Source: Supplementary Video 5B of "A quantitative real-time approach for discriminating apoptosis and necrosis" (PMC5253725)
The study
The authors make human U251 cells (called neuroblastoma in the paper) that stably express a soluble caspase sensor, ECFP-DEVD-EYFP, together with DsRed targeted to mitochondria. They film the cells under different compounds to follow how individual cells die.

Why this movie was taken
It is one of the additional examples for selected drugs, filmed live by confocal microscopy at 37 °C and 5% CO2. The text does not name the drug in this file, so the treatment is unsure. The single panel appears to be the ECFP/EYFP ratio image; the Mito-DsRed channel does not appear to be displayed. The colour bar runs from 0 (magenta) through blue, cyan, green and yellow to 2 (red). Cutting of the DEVD linker by active caspases reduces FRET and raises the ratio; imaging was set so that untreated cells average about 0.5. The printed clock runs from 0:00:00 to 16:59:59 (about 17 h); the frame interval is not stated for this movie. Scale bar 50 µm.

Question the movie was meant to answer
Do the sensor's ratio and signal change in each cell during treatment, and if so, when and how?

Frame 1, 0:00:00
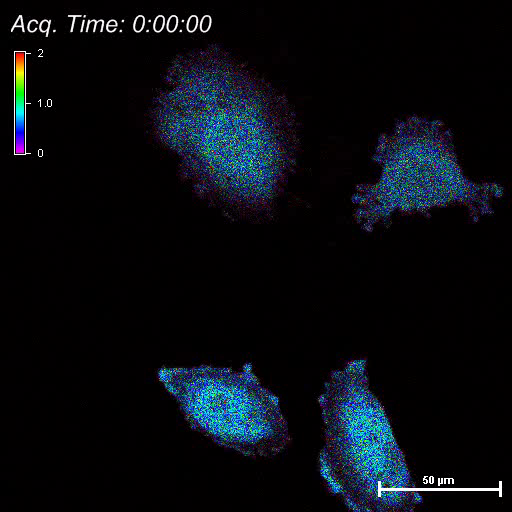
Four U251 cells are alive and holding their caspase sensor intact at the start of filming. Each makes a soluble protein in which ECFP and EYFP are joined by a DEVD linker. While the linker is whole, excited ECFP passes energy to EYFP and the ECFP/EYFP ratio stays low. Executioner caspases, mainly caspase-3 and -7, cut DEVD during apoptosis, so the ratio climbs. Because the probe is free in the cytosol, it also reports on the plasma membrane: a cell that ruptures without activating caspases should lose its signal with no prior ratio rise. An apoptotic cell that later ruptures should show the rise first, then the loss. The unnamed drug tests which route each cell takes, if any.

Here the ratio sits mostly around 0.5 to 0.8 in all four cells, near the untreated baseline, with pixel-to-pixel scatter that is photon noise rather than local caspase activity. The probe fills the cell bodies and reaches the margins, so the membranes are retaining it. The cells are spread and attached, with lobed, ruffled edges that probably reflect active protrusion, though early blebbing cannot be excluded from one frame. The two upper cells are dimmer, probably through lower expression or a flatter shape.

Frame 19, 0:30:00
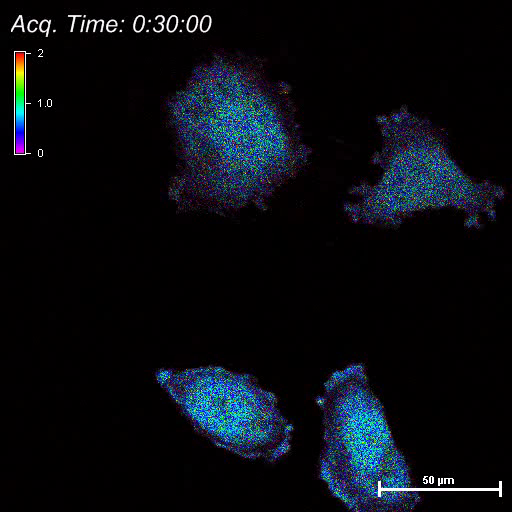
All four cells are still alive by the sensor's measure and are actively remodelling their edges, with no sign of caspase activation after half an hour. The ratio stays near its starting range in every cell, so the DEVD linker remains largely uncut, and the probe still fills the cell bodies, so the plasma membranes are holding.

What changes is the margin. The upper left cell draws in part of its left flank and spreads at its lower left, while its upper right neighbour pushes out a narrow projection at its top. In the two lower cells, a stronger rim lies beyond a dimmer band, probably a thin lamella ending in a thicker, actin-driven ruffle. Because the cells stay spread and attached as the lobes are rearranged, ordinary protrusion and retraction now looks likelier than apoptotic blebbing. Individual blebs usually come and go within minutes, though, so these two time points cannot exclude them.

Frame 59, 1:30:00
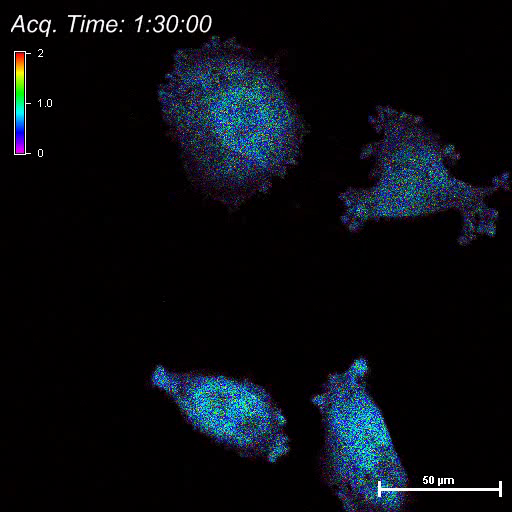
All four cells are still keeping their sensor uncut and their membranes sealed, while the two lower cells pull in their thin margins and the upper right cell reaches out. In each the ratio stays within its starting scatter and the probe still fills the body, so this reshaping comes without detectable executioner caspase activity.

The two lower cells lose much of the thin lamella and outer rim seen at 0:30, leaving narrower bodies with knobbed ends. The upper right cell's flanks turn concave, but its lobed arms lengthen enough that its footprint grows by roughly a seventh, so it is extending between its bays rather than shrinking. A thick ruffle that formed at its top by 1:00 has broken into small lobes by 1:30. Protrusion at attached tips, with actomyosin tension drawing in the edge between them, would probably produce these shapes. The upper left cell advances at its upper left and withdraws the lower left spread noted earlier, which looks more like a turnover of protrusions.

Ordinary motility or an early drug effect on the cytoskeleton or adhesion could explain this; without an untreated comparison, the movie cannot separate them.

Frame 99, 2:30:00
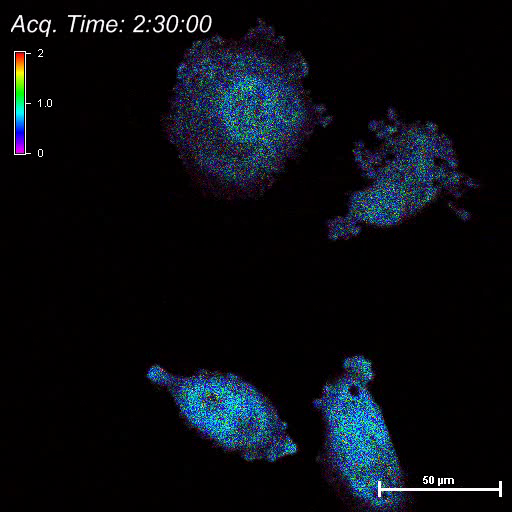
The upper right cell is now reorganising itself most strongly, again without detectable caspase activation. It draws in the long arms on its right, shifts its body toward the lower left, and turns its upper left flank into branched, lobed projections separated by gaps, first clear at 2:00. Part of this is probably retraction between points that stay attached. The clustered lobes could be small ruffles or blebs, so blebbing remains open for this cell. Its ratio scatters around the starting range, so the sensor gives no support for apoptosis.

The upper left cell moves its protrusive activity to its upper right side and withdraws its lower tip. The two lower cells keep their compact bodies. The lower right one enlarges its top knob and, just below it, shows a sharp gap about 5 µm wide that excludes the probe, probably a vacuole or a space enclosed by folding lobes. All four still hold their sensor, so none has ruptured.

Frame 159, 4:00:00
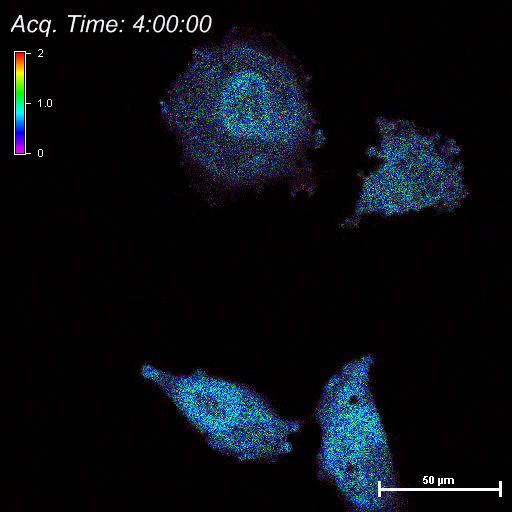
The upper right cell is gathering its separated lobes into a compact, continuous body rather than progressing into apoptosis. Some upper left lobes still stand apart at 3:00, but by 4:00 the outline is a smoother polygon, and its lower left end, drawn out into a thin tail by 3:00, has shortened, probably as a rear attachment releases. Its footprint falls by about a sixth, from roughly 1,800 to 1,500 µm², so the cell is still withdrawing overall rather than spreading again. Orderly retraction remains a better explanation than apoptotic blebbing, and its ratio still shows no sustained rise.

The lower right cell keeps its probe-free gap for 90 minutes while the top knob forks and then tapers into a point. A gap that survives this reshaping is more likely a vacuole than a space between lobes. A second, smaller one appears lower in the body by 3:30–4:00. Both could be macropinosomes or drug-induced vacuoles. Its left neighbour extends a projection, joined to it by a very faint thread at 4:00, perhaps a filopodial contact.

All four cells retain probe at baseline ratio, so neither caspase activation nor rupture is detectable.

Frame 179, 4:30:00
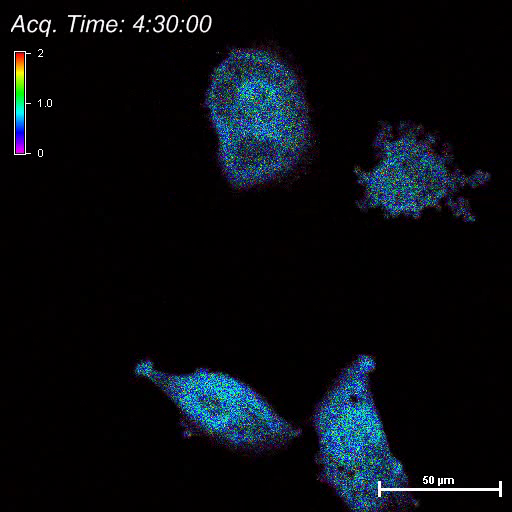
The upper left cell has abruptly pulled in its spread edge, again without detectable caspase activation. Within half an hour its left margin moves inward by nearly 20 µm, its width falls from about 68 to 48 µm and its footprint shrinks by a third, leaving an oval body with a smoother outline. Release of adhesions under actomyosin tension probably explains this. The probe looks more even through the body, as expected if thin cytoplasm is gathered into a thicker cell, and its retention argues against rupture. The brighter centre is the nucleus: in the companion recording of this field, where Mito-DsRed is shown, mitochondria ring it. The diffuse, probe-poor zone lower in the body lies outside the nucleus, beside and among these mitochondria, so crowded organelles probably displace the soluble probe there.

The upper right cell has lost its tail and keeps roughly the same footprint, but its right side has drawn out into two lobed arms. Continued shifting of attachments still fits best, though blebbing cannot be dismissed.

The lower left cell tapers to a point and its faint thread is no longer visible. Its neighbour keeps its upper vacuole-like gap and spreads at its base. All four ratios stay near baseline.

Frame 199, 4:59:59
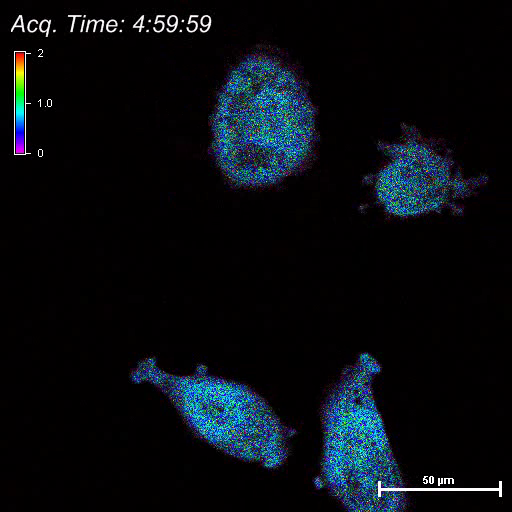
The upper right cell is now contracting and rounding, still without detectable caspase activation. Its footprint falls by nearly a fifth in half an hour: the main body shrinks from roughly 37 to 30 µm across and becomes nearly circular, leaving thin, lobed remnants around it, two of them almost detached in this plane. Such remnants look more like retraction fibres held at old adhesions than blebs, which would bulge from the body as smooth spheres.

The other cells do not share this step. The upper left cell loses its lower left corner and becomes egg-shaped with little further loss of area, and keeps its probe-poor zone. The lower left cell even covers slightly more ground: it withdraws its pointed tip into a blunt, lobed end, shows a small knob on its upper side and keeps its long knobbed arm. Its neighbour narrows along its left flank; its single upper gap now appears as two smaller ones, perhaps a vacuole dividing or lying differently in the optical section.

A drug effect on adhesion or contractility could act on cells at different times, though motility remains possible. Ratios stay near baseline and the probe is retained, so neither apoptosis nor rupture is supported.

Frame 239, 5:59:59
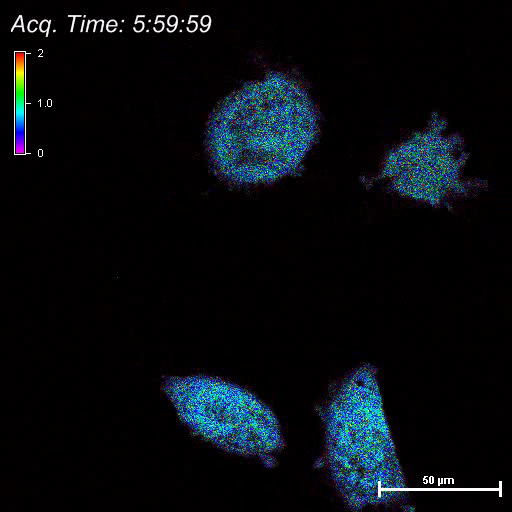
Three of the cells are contracting, at different rates, and all four still keep their caspase sensor largely uncut. The lower left cell is quickest: by 5:30 it has withdrawn its knobbed arm by more than 10 µm, losing a fifth of its footprint and its upper knob, and leaving a compact spindle that later shows a small lobe at its lower right end. The upper left cell pulls its top inward and widens slightly into a nearly round body, with faint remnants beyond the retreating edge.

The upper right cell shrinks only slightly and does not continue rounding. Its body becomes angular and shifts toward the upper right while its left and rightmost tips stay almost in place, supporting tension against persistent adhesions rather than apoptotic blebbing. Its slight excess of higher-ratio pixels is too small, in so dim a cell, to count as activation.

The lower right cell keeps its footprint. It absorbs its top neck into a broader tip and again shows one clear gap, through vacuole fusion or a changed optical plane. All four retain probe, so no rupture is detectable.

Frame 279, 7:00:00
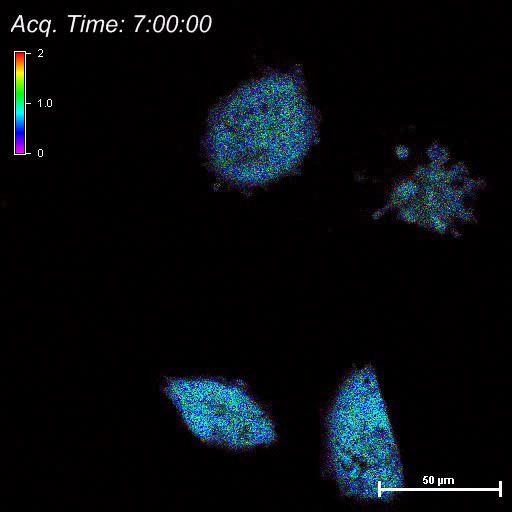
The upper right cell is now breaking up into rounded lobes, the first change here that looks more like a dying cell than one shifting its adhesions. By 6:30 its body has moved downward and its left attachments have faded; by 7:00 smooth knobs surround it, and a sphere about 6 µm across lies apart from the body in this plane. This reopens blebbing, which I had judged less likely than retraction. Yet its ratio shows no clear rise above its earlier scatter, so executioner caspases are not detectably active. Caspase-independent blebbing or collapse is possible, as is cleavage still too weak to detect in so dim a cell. The body and sphere hold probe, which argues against complete rupture.

The lower right cell withdraws its side lobes and basal corner, while more probe-poor spots become distinct low in its body, probably accumulating vacuoles. The lower left cell loses its end lobe by 6:30 and shows a small one on top by 7:00. The upper left cell changes little. These three also stay near baseline.

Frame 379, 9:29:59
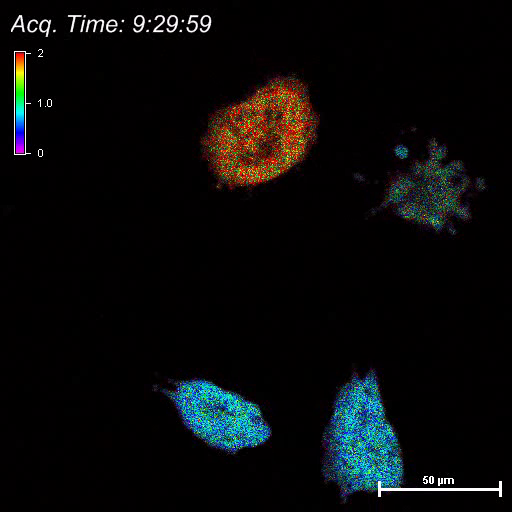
The upper left cell has switched on its executioner caspases, committing it to apoptosis after more than eight hours at baseline. Its median ratio is still about 0.65 at 8:30, near 1.4 by 9:00 and about 1.9, close to the top of the scale, by 9:30. This abrupt rise throughout the cell fits caspases cutting a diffusible sensor. In other cells such a switch typically follows cytochrome c release from mitochondria, which this sensor cannot show. Photobleaching of EYFP is unlikely because the lower neighbours stay near baseline. The cell keeps its probe, so its membrane still holds. Its nucleus, slightly brighter than the cytosol until 8:30, becomes the main probe-poor area by 9:30; chromatin condensation or a change in nuclear transport could exclude the probe, though a shifted plane could contribute.

The upper right cell's lobes and detached sphere barely move for 2.5 hours, weakening active blebbing. Caspase activity is now starting there too: its body dims, and its ratio, 0.65–0.7 up to 9:00, reaches about 0.95 by 9:30 while the sphere changes less. Equally dim edges of the lower cells show no such rise, so dimness alone does not explain it.

The lower left cell withdraws its tip, leaving thin fibres, and its neighbour loses its distinct vacuole-like gaps.

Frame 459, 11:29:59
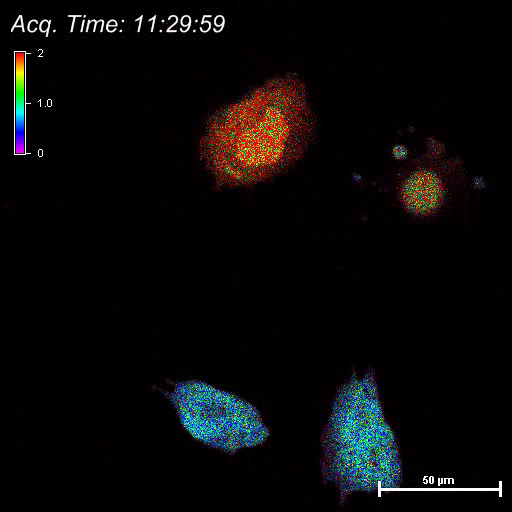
Both upper cells now pass from caspase activation into membrane failure. The upper right cell's ratio climbs steadily to about 1.3 by 10:00 and 1.7 by 10:30, slower than its neighbour's switch, and most cytosolic probe is gone by 11:00. Rise before loss fits apoptosis followed by secondary necrosis. A rounded, probe-rich compartment remains and swells from about 14 µm across at 11:00 to 16–17 µm at 11:30. In the companion recording it first appears beside the mitochondria, where the nucleus lay, inside the cell's older outline; it could be a swelling nucleus or a fluid-filled membrane balloon. The detached sphere stays well below it in ratio, so it was probably sealed off before caspases became fully active.

The upper left cell holds its high ratio. Probe fills its nucleus by 11:00, as expected once caspases make the nuclear envelope leakier (PMC7184752), and by 11:30 the nucleus outshines a dimming cytosol. Over the same half hour its mitochondria lose much of their DsRed, which turns diffuse, so mitochondrial barriers appear to fail as cytosolic probe begins leaking.

The lower cells creep only to about 0.75 or less. The left one dims by 11:00, ahead of its neighbour, perhaps an early leak. The right one's vacuole-like gaps reappear by 10:30, then fade.

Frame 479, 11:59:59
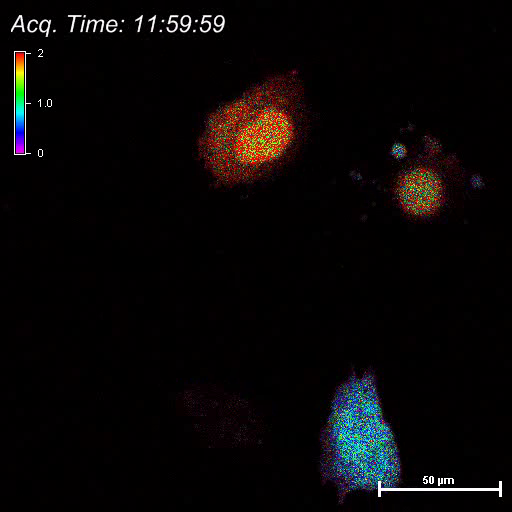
The lower left cell has lost its membrane barrier without any detected caspase activation, which is the pattern expected of primary necrosis. At 11:30 it was dimmer than an hour before but still filled with probe near baseline ratio; by 12:00 almost all of that probe is gone, leaving a barely visible ghost in the same place and of similar outline. In the companion recording its mitochondria stay in place and keep most of their DsRed, which rules out detachment or focus loss and shows that soluble probe went while organelles remained. Uncut sensor probably escaped through a ruptured membrane, perhaps after a slow leak. Caspase activation and rupture both falling within this half hour cannot be excluded, but the upper left cell kept most of its probe for more than two hours after its ratio rose.

That upper left cell continues its slower decline: its cytosol dims, especially on the right, around a sharper, high-ratio nucleus. The upper right cell's rounded compartment swells a little more, to about 18 µm across. The lower right cell stays near baseline and retains probe, so it alone shows neither caspase activation nor membrane failure.

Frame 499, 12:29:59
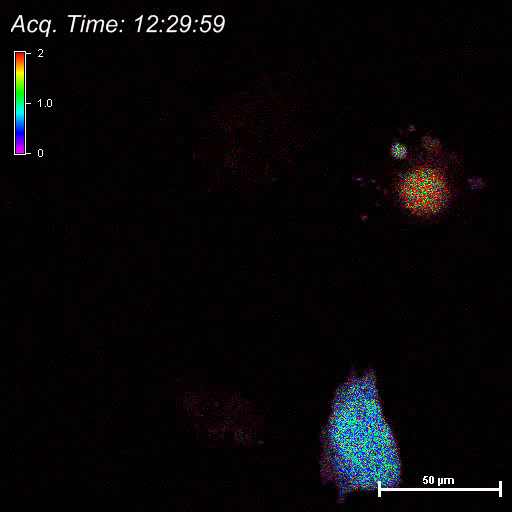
The upper left cell has completed the apoptotic route: it switched on caspases by 9:00, held the cleaved sensor for about three hours, and has now lost nearly all of it, including the probe in its nucleus. Only a faint ghost remains where the cell lay, which fits secondary necrosis, with the plasma membrane failing after caspase activation. The slow dimming since 11:30 followed by near-complete loss within this half hour suggests a partial leak that became full rupture. In this ratio image its ghost resembles the lower left cell's, but in the companion recording the two differ: its mitochondria have lost most of their DsRed, and the diffuse DsRed in its nucleus is gone with the sensor, whereas the lower left cell's mitochondria still hold theirs.

The upper right cell's rounded compartment still holds probe, with a ratio near the top of the scale and a width steady at about 18 µm. Because it grew after 11:00 and sits inside the cell's older outline, a shrunken whole-cell remnant is unlikely. Its mitochondria have dropped out of the optical section meanwhile, which favours a ballooned compartment filling the plane, though a swollen nucleus is not excluded. The lower right cell retains probe near baseline.

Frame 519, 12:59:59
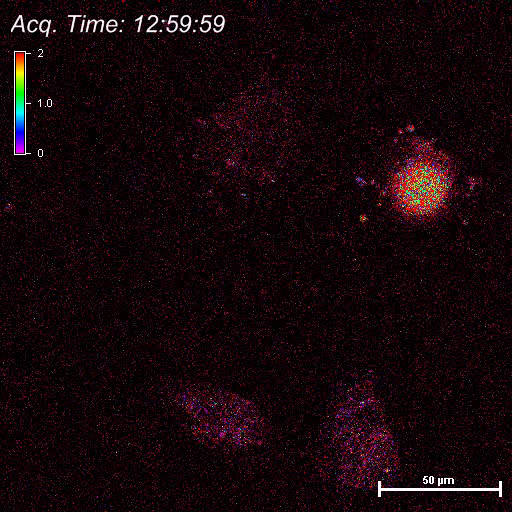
The lower right cell has now ruptured too, following the same apparently caspase-independent route as its left neighbour. At 12:30 it was full of probe near baseline ratio; by 13:00 only a faint ghost of the same outline remains, so uncut sensor probably escaped through a failed plasma membrane. Loss with no recorded ratio rise supports primary necrosis, although a very fast caspase switch within the unsampled half hour remains possible. The ghost's few scattered ratio values are too weak to reveal cleavage. The older ghosts show more clearly only because the display seems to have been rescaled after this bright cell was lost, not because probe returned.

The upper right remnant keeps its high-ratio probe in a rounded body, consistent with a compartment still sealed after caspase activation; its slight apparent enlargement could be rescaling rather than swelling. Its detached low-ratio sphere has vanished, having probably burst or drifted away.

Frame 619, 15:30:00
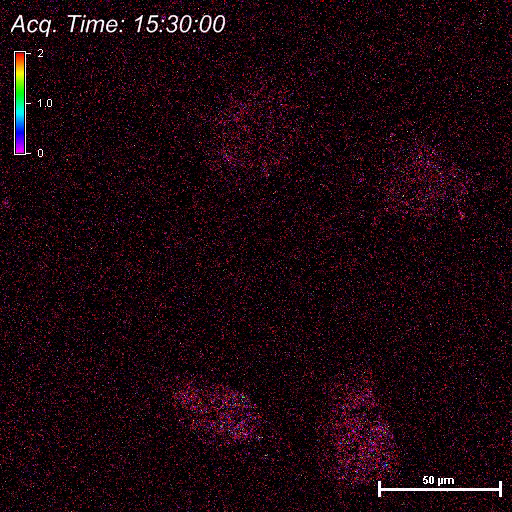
The upper right cell has now lost its last large store of probe, so no cell body in the field retains the sensor. Its high-ratio rounded body is full at 13:00 and empty by 13:30, about four hours after its ratio rise became clear, somewhat longer than the three hours or so the upper left cell took. Caspase activation followed by abrupt loss supports apoptosis ending in secondary necrosis; in other cells, membrane ballooning is a usual last step of that process (PMC5216131).

The ghost it leaves is broader and more angular than the rounded body, which fits a cytoplasm that had already emptied around 11:00. In the companion recording its mitochondria return to the optical section at 13:30, close to where they lay before 11:00, as expected if a swollen compartment burst and the cell settled; whether that compartment was a balloon or the nucleus stays open.

Small fragments around the cell outlast this rupture, then fade one by one until only very faint specks remain at 15:30. They were probably separately sealed blebs or retraction remnants that leaked or drifted off later. The other three ghosts hold their outlines, as expected of attached, emptied corpses; the grainier background is probably display rescaling, and ratios this faint no longer report cleavage.

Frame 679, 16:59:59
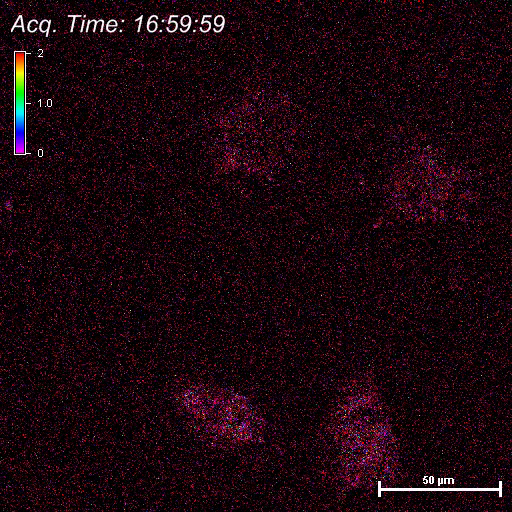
The four cells are now inert, attached corpses, and nothing about their fate changes in the last 90 minutes. Each ghost stays in place with much the same outline and no probe returns, so the membrane failures were permanent. The faint signal left in them does not fade over these hours and partly follows the mitochondria that still hold DsRed in the companion recording, so it is probably organelle autofluorescence or a little DsRed spilling into the sensor channels rather than free sensor, which should have washed out. Its scattered ratios cannot report cleavage. A few faint specks still come and go at the upper right ghost's margins.

Over the whole movie, the two upper cells raised their ratio before losing probe, fitting apoptosis followed by secondary necrosis, most securely in the upper left. The two lower cells emptied from baseline while their mitochondria kept DsRed, fitting primary necrosis, within the limit of half-hour sampling. One treatment therefore probably led neighbouring cells down different routes, though without the drug's identity or an untreated control its mechanism stays open.

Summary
Each U251 cell carries a soluble sensor that reports two steps of death: executioner caspases cut its DEVD linker and raise the ECFP/EYFP ratio, and a ruptured plasma membrane lets it escape. For about eight hours all four cells kept the sensor largely uncut and sealed in while they reshaped their edges and, at different times, contracted. The upper right cell broke into rounded lobes by 7:00. The upper left cell switched on caspases between 8:30 and 9:00, neared the top of the scale by 9:30, dimmed from 11:30 and was empty by 12:30. The upper right cell's ratio began a slower climb between 9:00 and 9:30 and reached about 1.7 by 10:30. Its cytoplasm emptied by 11:00, but a rounded, swelling compartment held cleaved probe until 13:00–13:30. The lower left cell dimmed from 11:00 and emptied from baseline between 11:30 and 12:00; the lower right emptied between 12:30 and 13:00. In the companion recording of the same field, both lower cells kept their mitochondrial DsRed after losing the sensor. At 16:59:59 only attached ghosts remained. The cells probably died by two routes: apoptosis with secondary necrosis, and primary necrosis.

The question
Largely answered. Signal is lost in all four cells, but the ratio clearly rises first in only two. The upper left gives the firmest answer: about 0.65 at 8:30, 1.4 at 9:00, 1.9 at 9:30, still bright at 11:59:59 and gone at 12:30. The upper right rises from 0.7 at 9:00 to 0.95 at 9:30, 1.3 at 10:00 and 1.7 at 10:30, and loses probe in two steps, at 11:00 and 13:30; equally dim parts of other cells show no such rise. The lower cells drift only from about 0.6 to at most 0.75, read about 0.7 in their last filled frames, and are empty in the next. Half-hour sampling could miss a rapid caspase switch just before rupture, but their retained mitochondrial DsRed fits primary necrosis. Ratios in the final ghosts are mostly noise. The unknown drug and missing untreated control leave the cause open.

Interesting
The upper right cell's small detached sphere stays well below the body's ratio, drifting only to about 1 while the body nears the top of the scale. It probably sealed off before caspases became fully active, so it kept mostly uncut sensor. Confidence is moderate; a membrane dye, z-stacks and faster imaging would test for a hidden connection.

Both caspase-active cells keep a rounded, probe-rich compartment as the surrounding cytosol dims. In the upper left it is the nucleus, ringed by mitochondria: it excludes probe after caspases switch on, refills by 11:00, and then also takes up DsRed released from mitochondria. In the upper right the compartment swells from about 14 to 18 µm while the mitochondria leave the optical section, so it could be a membrane balloon or a swollen nucleus. Confidence is low to moderate; a nuclear marker, a membrane-impermeant dye and z-stacks would help.

The two brighter cells die without detected caspase activity, while the two dimmer ones activate it. Abundant sensor might compete with natural caspase substrates, or energy state might decide the route. Confidence is very low with four cells; sorting by expression, ATP imaging and a caspase inhibitor would test this.

